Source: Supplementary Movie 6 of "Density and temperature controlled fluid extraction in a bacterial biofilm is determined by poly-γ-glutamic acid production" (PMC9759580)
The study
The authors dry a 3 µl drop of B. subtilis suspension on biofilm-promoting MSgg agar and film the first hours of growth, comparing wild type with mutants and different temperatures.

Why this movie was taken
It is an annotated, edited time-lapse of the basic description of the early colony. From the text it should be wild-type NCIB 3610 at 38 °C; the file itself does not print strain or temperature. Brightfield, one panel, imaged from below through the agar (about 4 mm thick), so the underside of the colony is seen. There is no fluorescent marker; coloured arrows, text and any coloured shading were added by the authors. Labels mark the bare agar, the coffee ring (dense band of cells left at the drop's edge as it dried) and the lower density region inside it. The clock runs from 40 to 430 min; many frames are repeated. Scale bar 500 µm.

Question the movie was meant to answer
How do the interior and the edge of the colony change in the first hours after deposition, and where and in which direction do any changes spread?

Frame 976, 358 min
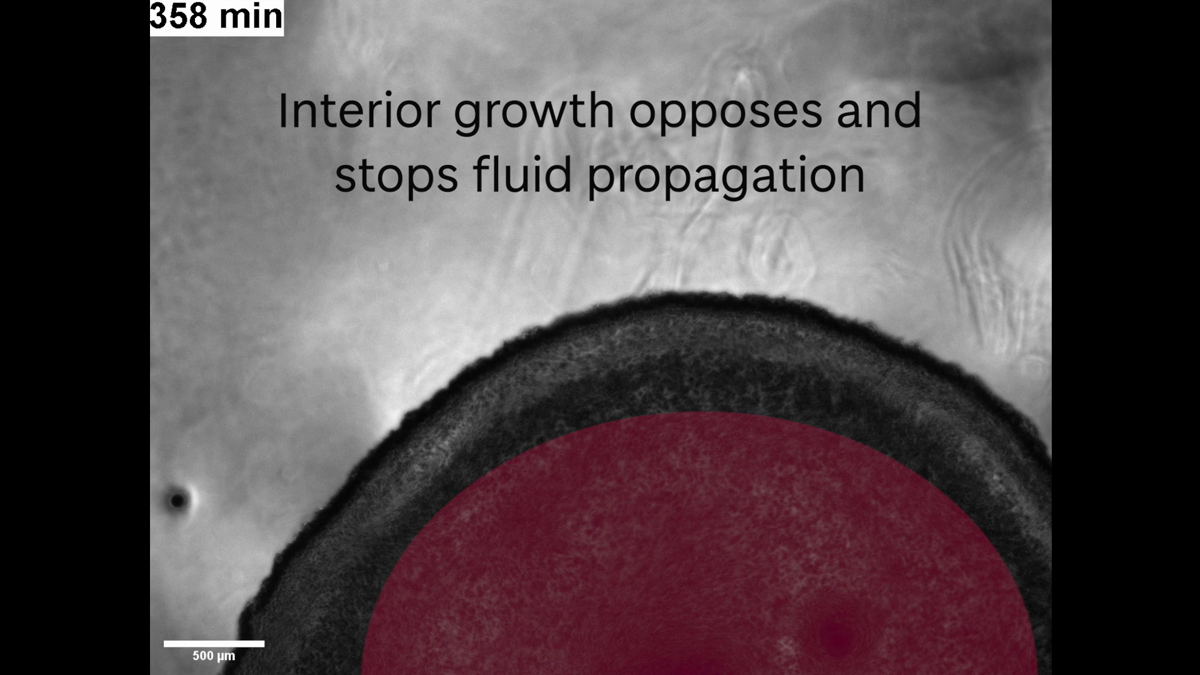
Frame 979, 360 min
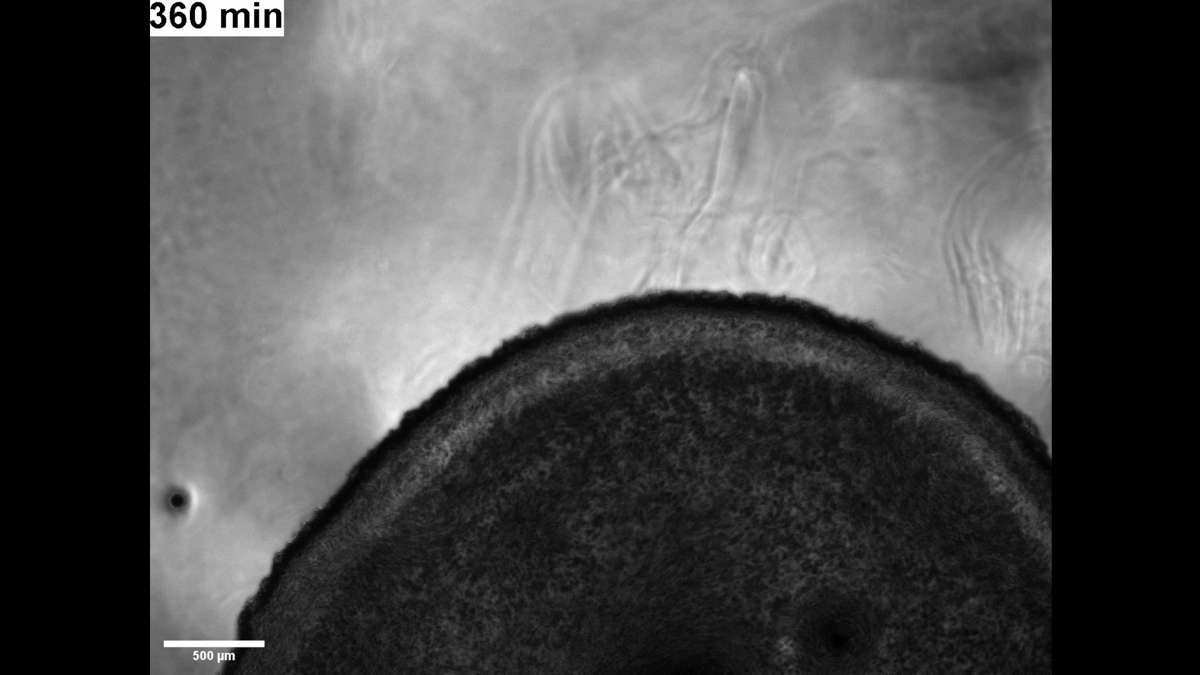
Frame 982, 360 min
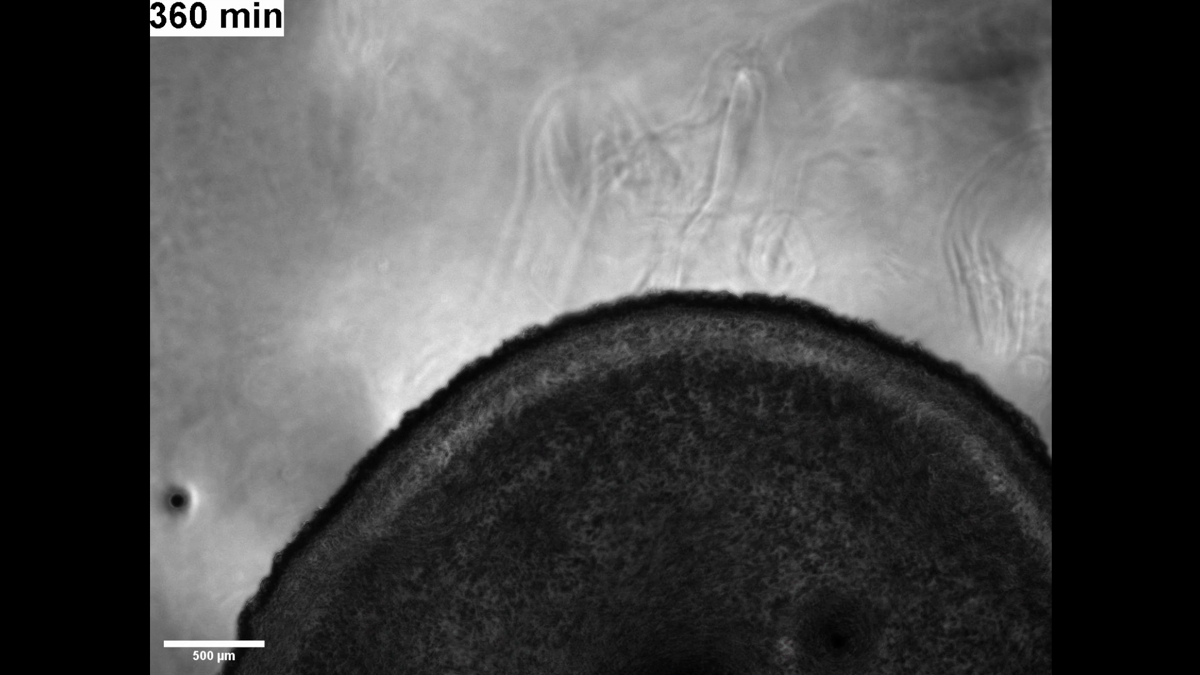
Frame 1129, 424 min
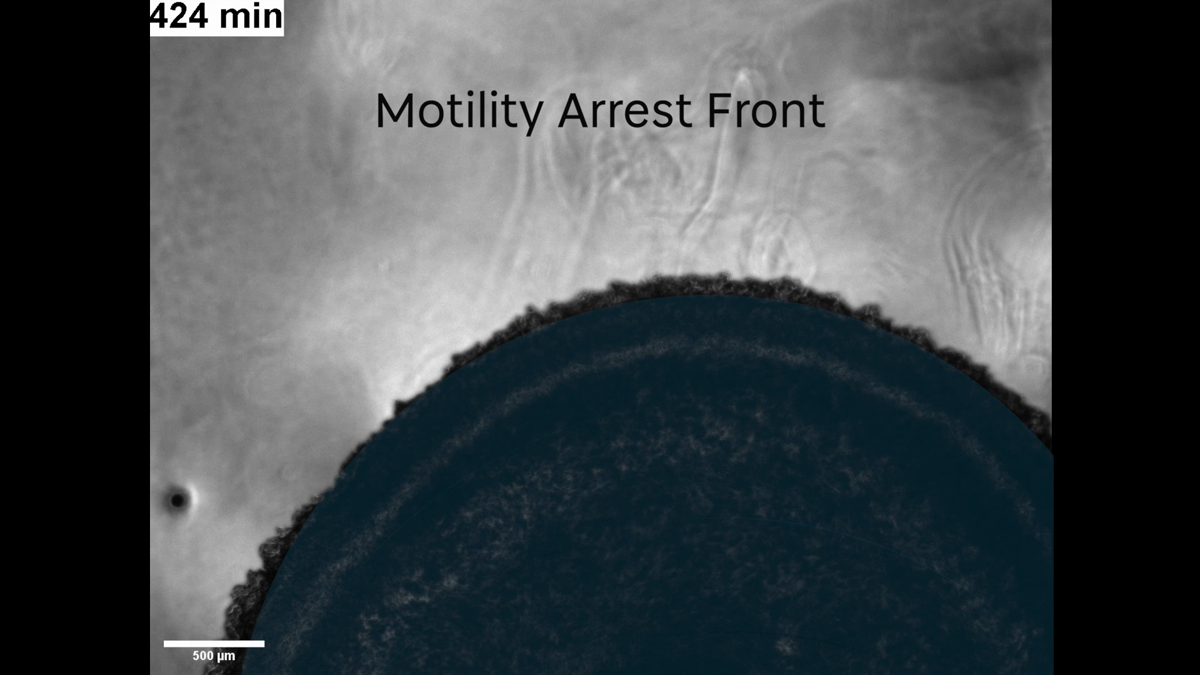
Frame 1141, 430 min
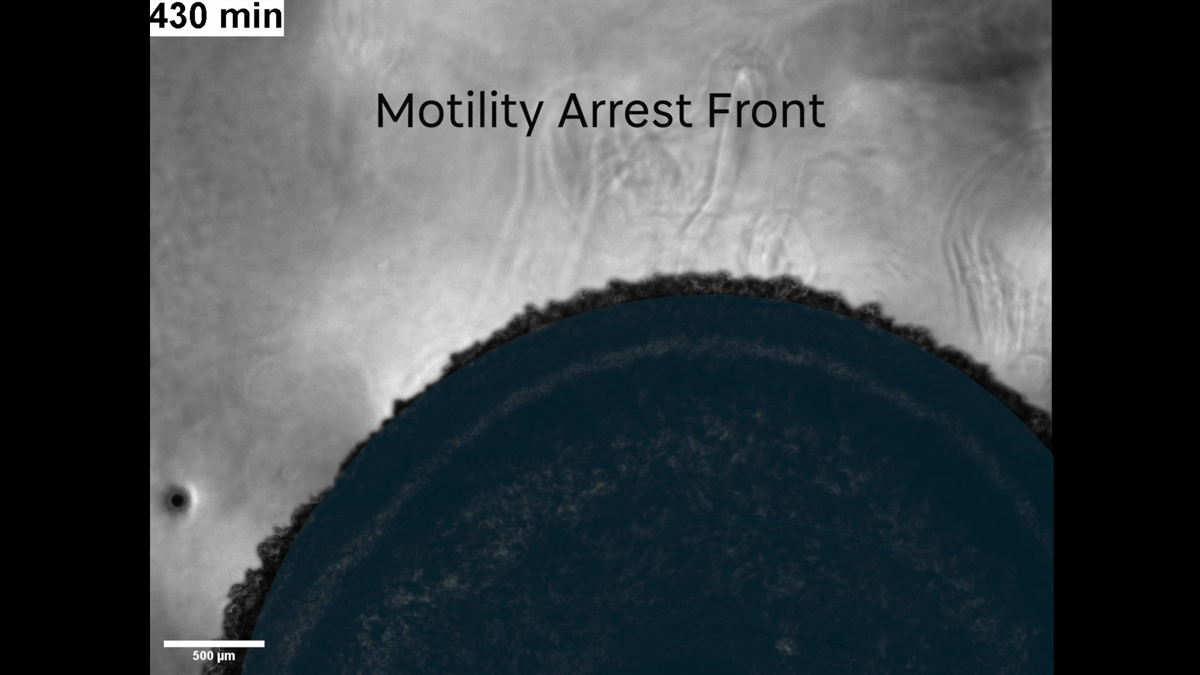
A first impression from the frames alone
The late inward front crosses texture that was already stable, so it may report something other than motility arrest. Seen, mostly in the unannotated copy described in my notes: after 360 min a smooth dark line moves inward, leaving coarse, pale-flecked, persistent texture behind it. It slows from above 10 to about 5-6 µm/min and reaches about 750 µm by 426 min. Between roughly 300 and 350 min, fine texture was remade mainly within about 500 µm of the edge and was already stable deeper in. The front therefore continues for a few hundred micrometres through cells whose pattern showed no reshuffling. The authors' stepped shading runs ahead of it and covers the whole visible colony. Inference: beyond about 500 µm the line may mark a change in thickness, fluid content, matrix or oxygen. It could match motility arrest in the outer belt and a different process deeper in. Slowing might suit a diffusing cue or a receding fluid level better than a constant-speed relay, but too few positions are known to fit a law.

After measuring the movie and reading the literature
Late colony wave crosses already steady texture
In a young Bacillus subtilis colony a late wave, labelled in the movie as the line where swimming stops, keeps moving inward through a region where no fast movement could be detected beforehand and rearranges the fine pattern as it passes.

The test that would decide this, fast imaging ahead of the line beyond 575 µm, does not exist in the movies opened. What follows rests on 2-min frames and one colony per strain.

About three hours after a drop of B. subtilis dries on agar, its dense rim draws in fluid and becomes a dark belt of swimming cells. Later the film labels an inward sweep "Motility Arrest Front". The first reader noticed that the line crosses texture that was already steady. In the one wild-type colony that is right.

Movie 1 is the same recording without shading. A single dark line runs inward after 360 min, from 575 µm at 382 min to 800 µm at 416 min, at about 6.3 µm/min and probably slowing. Change that vanishes within 2 min, expected of swimmers, is found to about 490 µm and is undetectable at 535-926 µm. Around the line, slow remodelling rises in 9 of 9 sector-depths between 584 and 682 µm. Part of that rise is increasing contrast, but texture deeper in at the same moment changes about four times less. So beyond about 575 µm there is no detectable motion for the line to arrest.

Whether arrest and line are separate processes is less clear. In the belt, fast change fades inward, from 312 min at 95 µm to 356 min at 437 µm, in the same direction as the line and somewhat ahead of it. One wave with a leading arrest zone would fit. Lag-2 correlation recovers in a partly opposite order.

A late inward wave occurs in 2 of 2 other colonies, but neither is a clean repeat. In epsA-O the front matches arrest in the outer 800 µm; then the interior steadies together at 424-436 min, only partly, and the front continues through it. In a matrix mutant the wave runs far inside a narrow belt, but its interior was itself changing beforehand.

The paper says wild-type arrest moves mainly outward, citing Movies 5 and 6; the line there goes inward. Fig. 3c plots only epsA-O; Fig. 1d has motility stopped at 330 min. Figs 2, 4, 5 and 6 and the supplementary images were not viewed. PMC12934947, opened in part, shares the fluid-to-gel theme but not this wave.

Seen: an inward wave, and steady texture ahead of it in wild type. Untested: its cause, and whether hidden swimmers exist. A motB colony filmed to 430 min, with height profiling, would help most.

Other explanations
(a) One inward wave that stops swimmers where there are any and continues where there are none. For: inward fading in the wild-type belt just before the line; epsA-O outer 800 µm. Against: epsA-O interior rises ahead of the front. About 0.35.
(b) Arrest front at all depths, deep swimmers hidden by a stable opaque layer. For: view through agar, 2-min frames, projection. Against: the same measure detects swimming in the belt. About 0.2.
(c) Oxygen, nutrient or diffusing cue behind the wave: a cause compatible with any of these. Slowing in wild type fits but does not discriminate laws, and MOESM12 shows no clear slowing. Untested.
(d) Focus, encoding or annotation artefact. Against: registration, unshaded Movies 1 and 5, three colonies. Below 0.05; the 360 and 424 min steps are real artefacts and their frames are excluded.

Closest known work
Nearest opened: PMC9759580 (source). Same colonies, names the front motility arrest. Left as new: in its own wild-type recording the line continues where no fast motion was detectable and moves opposite to the text.
PMC12934947 (opened, passages): PGA gives fluid motile annuli, and EPS is proposed to gel them. Same fluid/solid theme, no late inward wave in the passages read.
PMC9486643 (opened, passages): NCIB 3610 colony time-lapse with biomass reversing inward and motile pockets at the edge; bulk movement, not this wave.
PMC3000366, PMC6491038, PMC6470179: abstracts only. Srinivasan 2018 on wave fronts of matrix and sporulation: seen only in a reference list, not found by search, not opened.

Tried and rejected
Frame differences in the annotated movie: repeated frames and shading. Darkest point per frame: jumped on fixed texture. Arrival times at window edges (362, 428 min; slow peaks at 374) discarded. Fast-change values after 360 min are negative and were not read as arrest. Diffusive law not distinguishable. First MOESM12 script failed, rerun.
Measurements against my reading: inward fading in the belt ahead of the line; rising contrast inflates the remodelling burst; the deepest belt rows regain lag-2 correlation earlier than rows near 315 µm, the opposite order and closer to the paper's outward arrest; epsA-O texture ahead is only partly steady; in MOESM12 the whole interior decorrelates at 350-370 min, and lag-2 correlation at 810-1290 µm falls together to 0.76-0.83 at 444 min, so texture ahead of that wave was not fully steady.

